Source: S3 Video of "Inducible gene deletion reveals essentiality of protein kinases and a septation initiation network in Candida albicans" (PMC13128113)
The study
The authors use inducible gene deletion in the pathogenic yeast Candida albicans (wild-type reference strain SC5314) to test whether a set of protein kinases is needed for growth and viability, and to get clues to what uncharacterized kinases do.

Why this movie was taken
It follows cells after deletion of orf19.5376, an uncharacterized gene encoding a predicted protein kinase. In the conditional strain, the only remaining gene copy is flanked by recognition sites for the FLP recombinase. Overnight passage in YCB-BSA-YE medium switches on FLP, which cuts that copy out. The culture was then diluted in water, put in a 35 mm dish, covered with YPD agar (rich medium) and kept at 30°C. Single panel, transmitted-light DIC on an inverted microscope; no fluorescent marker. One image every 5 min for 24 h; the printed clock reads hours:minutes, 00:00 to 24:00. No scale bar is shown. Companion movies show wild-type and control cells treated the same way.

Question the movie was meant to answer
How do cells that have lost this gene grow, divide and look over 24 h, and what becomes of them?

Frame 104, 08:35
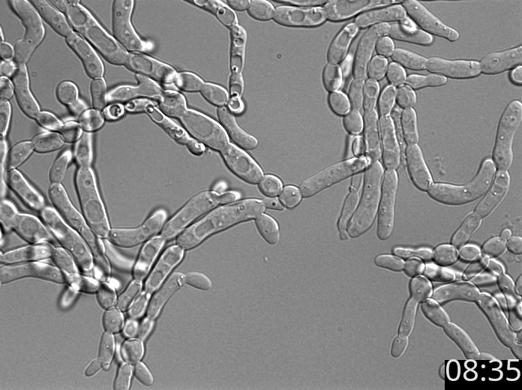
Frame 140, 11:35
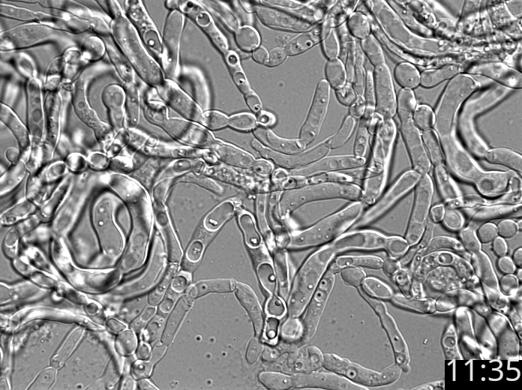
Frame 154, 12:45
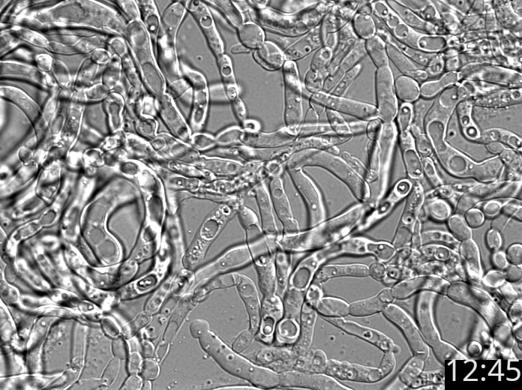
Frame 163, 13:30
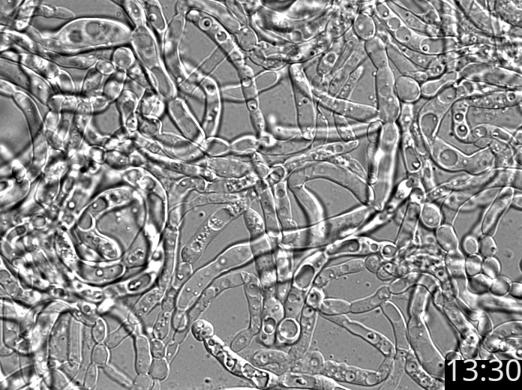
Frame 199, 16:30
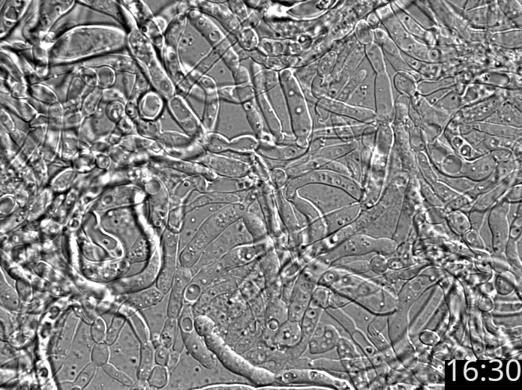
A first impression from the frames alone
Linked compartments of a chain lose turgor together in one 5-minute step. Seen: several adjoining cells repeatedly lose their full outlines between consecutive frames, often with granules newly present around them, while unlinked neighbours stay sharp and full. Known: yeast and pseudohyphal compartments are normally closed by a septum, and a sealed septum should confine a breach to one cell. Inference: septa or neck plugs may be incomplete in the mutant, making the chain a shared hydraulic compartment, so the kinase could act in septation or the cytokinesis-linked wall pathway. Sister cells reaching the same weakness together is the alternative.

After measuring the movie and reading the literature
Joined mutant yeast cells can empty together
In some chains of Candida cells lacking a septum-forming kinase, several joined cells deflate within 5 to 10 minutes of each other while nearby cells stay full, which is what missing or leaky cross-walls would produce, though no test of leakage was made.

What is missing comes first: nothing here tests whether fluid passes between the cells. That needs a tracer, septum staining of the same chains, wounding or faster imaging. The control that was opened shows no lysis in sampled frames, so it cannot show that a normal septum confines a breach.

Candida albicans cells that lose the orf19.5376 kinase grow as chains and lyse. The first reader saw joined cells lose pressure together. I scored 11 events, six in this movie and five in the kinase-dead movie S7. Four are well supported, including one of the reader's five. They were chosen by eye and are not a census.

At frames 81-82 three joined cells become empty ghosts; contrast falls 24, 29 and 44%, while the next cell beyond the proximal neck stays full. At 97-98 a mother and three chain cells shrink together, each with its largest change of 13 steps, and four neighbouring windows do not. In S7 eight windows along a chain and its side branch lose contrast over 101-103, and five of six do at 118-119. Pooled, 20 of 30 linked windows lose at least 15%, against 3 of 23 neighbours. That figure is descriptive.

Several measurements go the other way. A difference metric also ranks the step first in 10 of 22 neighbouring windows in S7. An apparently separate branch bursts at the same 118-119 step. At 130-131 the chain falls, but so do nearby structures, and the mother cell gives opposite answers with two window sizes. At 113-114 the next cell along barely changes. In the main movie 123-124 is spread over frames, 176-177 is crowded, and 235-236 and 246-247 are not specific to linked cells. S8 is too crowded.

Missing or unsealed septa remain the likeliest reason, about 65%. The paper already shows absent or misplaced chitin at necks, abnormal nuclear number and misplaced septin, and reports lysis. Septa that tear under pressure, unplugged pores, or a shared trigger are not excluded. Linked collapse was not found in the passages, Figs 4-6, or S4, S6, S7 and S8 Figs.

The nearest other result opened, on C. albicans chitin synthase mutants, scores single dead compartments in hyphae. What is left as new is small: in these mutants, some deaths involve several joined cells within 5-10 minutes. The idea that the limits mark older, sealed necks rests on one event, and S7 101-103, where collapse enters the founder-like cell, does not support it.

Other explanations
(a) Septa present but thin, tearing or bulging when a neighbour depressurises: same pixels at 5-min sampling; about 13%. In fission yeast secondary-septum mutants one or both daughters lyse, at separation (PMC12574955).
(b) Independent or shared-trigger lysis of equally weakened cells: about 12%, raised because an apparently separate branch burst at the same step in S7 118-119. Against: 7 joined compartments of different ages within two frames at S7 101-103 while neighbours stay. No permutation test on a blind census was run.
(c) Focus, crowding or displacement: may explain S3 176-177 and 235-236 (local shifts to 5 px); not shown for 246-247 (shifts up to 1 px). Unlikely for S3 81-82, 97-98, S7 101-103.
(d) Ordinary unplugged septal pores: about 10%; not excluded, since the control shows no lysis. C. albicans hyphae can show a single dead end- or mid-compartment (PMC4557417).
(e) A wall-integrity defect may explain tip bursting but not linkage.

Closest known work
Nearest, opened in passages: PMC13128113 (source). Same movies; septum loss and lysis already reported. Left as new: only that joined cells sometimes empty together, with counts. 
PMC4557417 (opened in passages): C. albicans chs2 chs8 mutant; dead end- or mid-compartments scored singly, tip lysis with caspofungin. Same organism and tip fragility; septa form there. 
PMC12574955 (opened in passages): fission yeast Ync13-Rga7-Rng10; defective septum, one or both daughters lyse on separation; no chains. 
PMC10023807, PMC5656841, PMC5519613 (abstracts in search only): septal pores plugged after wounding to limit cytoplasmic loss; same principle, other fungi. 
PMC13557712 (abstract only): budding yeast Elm1 and Gin4 in septin stability and ring constriction.

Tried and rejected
Automatic detection of one-step local changes: mostly growth and movement (109 hits in control S5), used only to find candidates. Contrast metric misses shrinking collapses (S3 97, S7 86, S7 113, where contrast rises); difference metric is unspecific in S7 (10 of 22 neighbours rank 1). The low-contrast branch window at S7 118 did not fall (39 to 43). Rejected: 235-236 and 246-247 as evidence of linkage; 'one 5-minute step' as a rule; my earlier counts of three clean S7 events and of S7 130-131 stopping at the mother; my earlier use of displacement to explain 246-247. S8 67-70 and 88-89 not clean linked collapses.

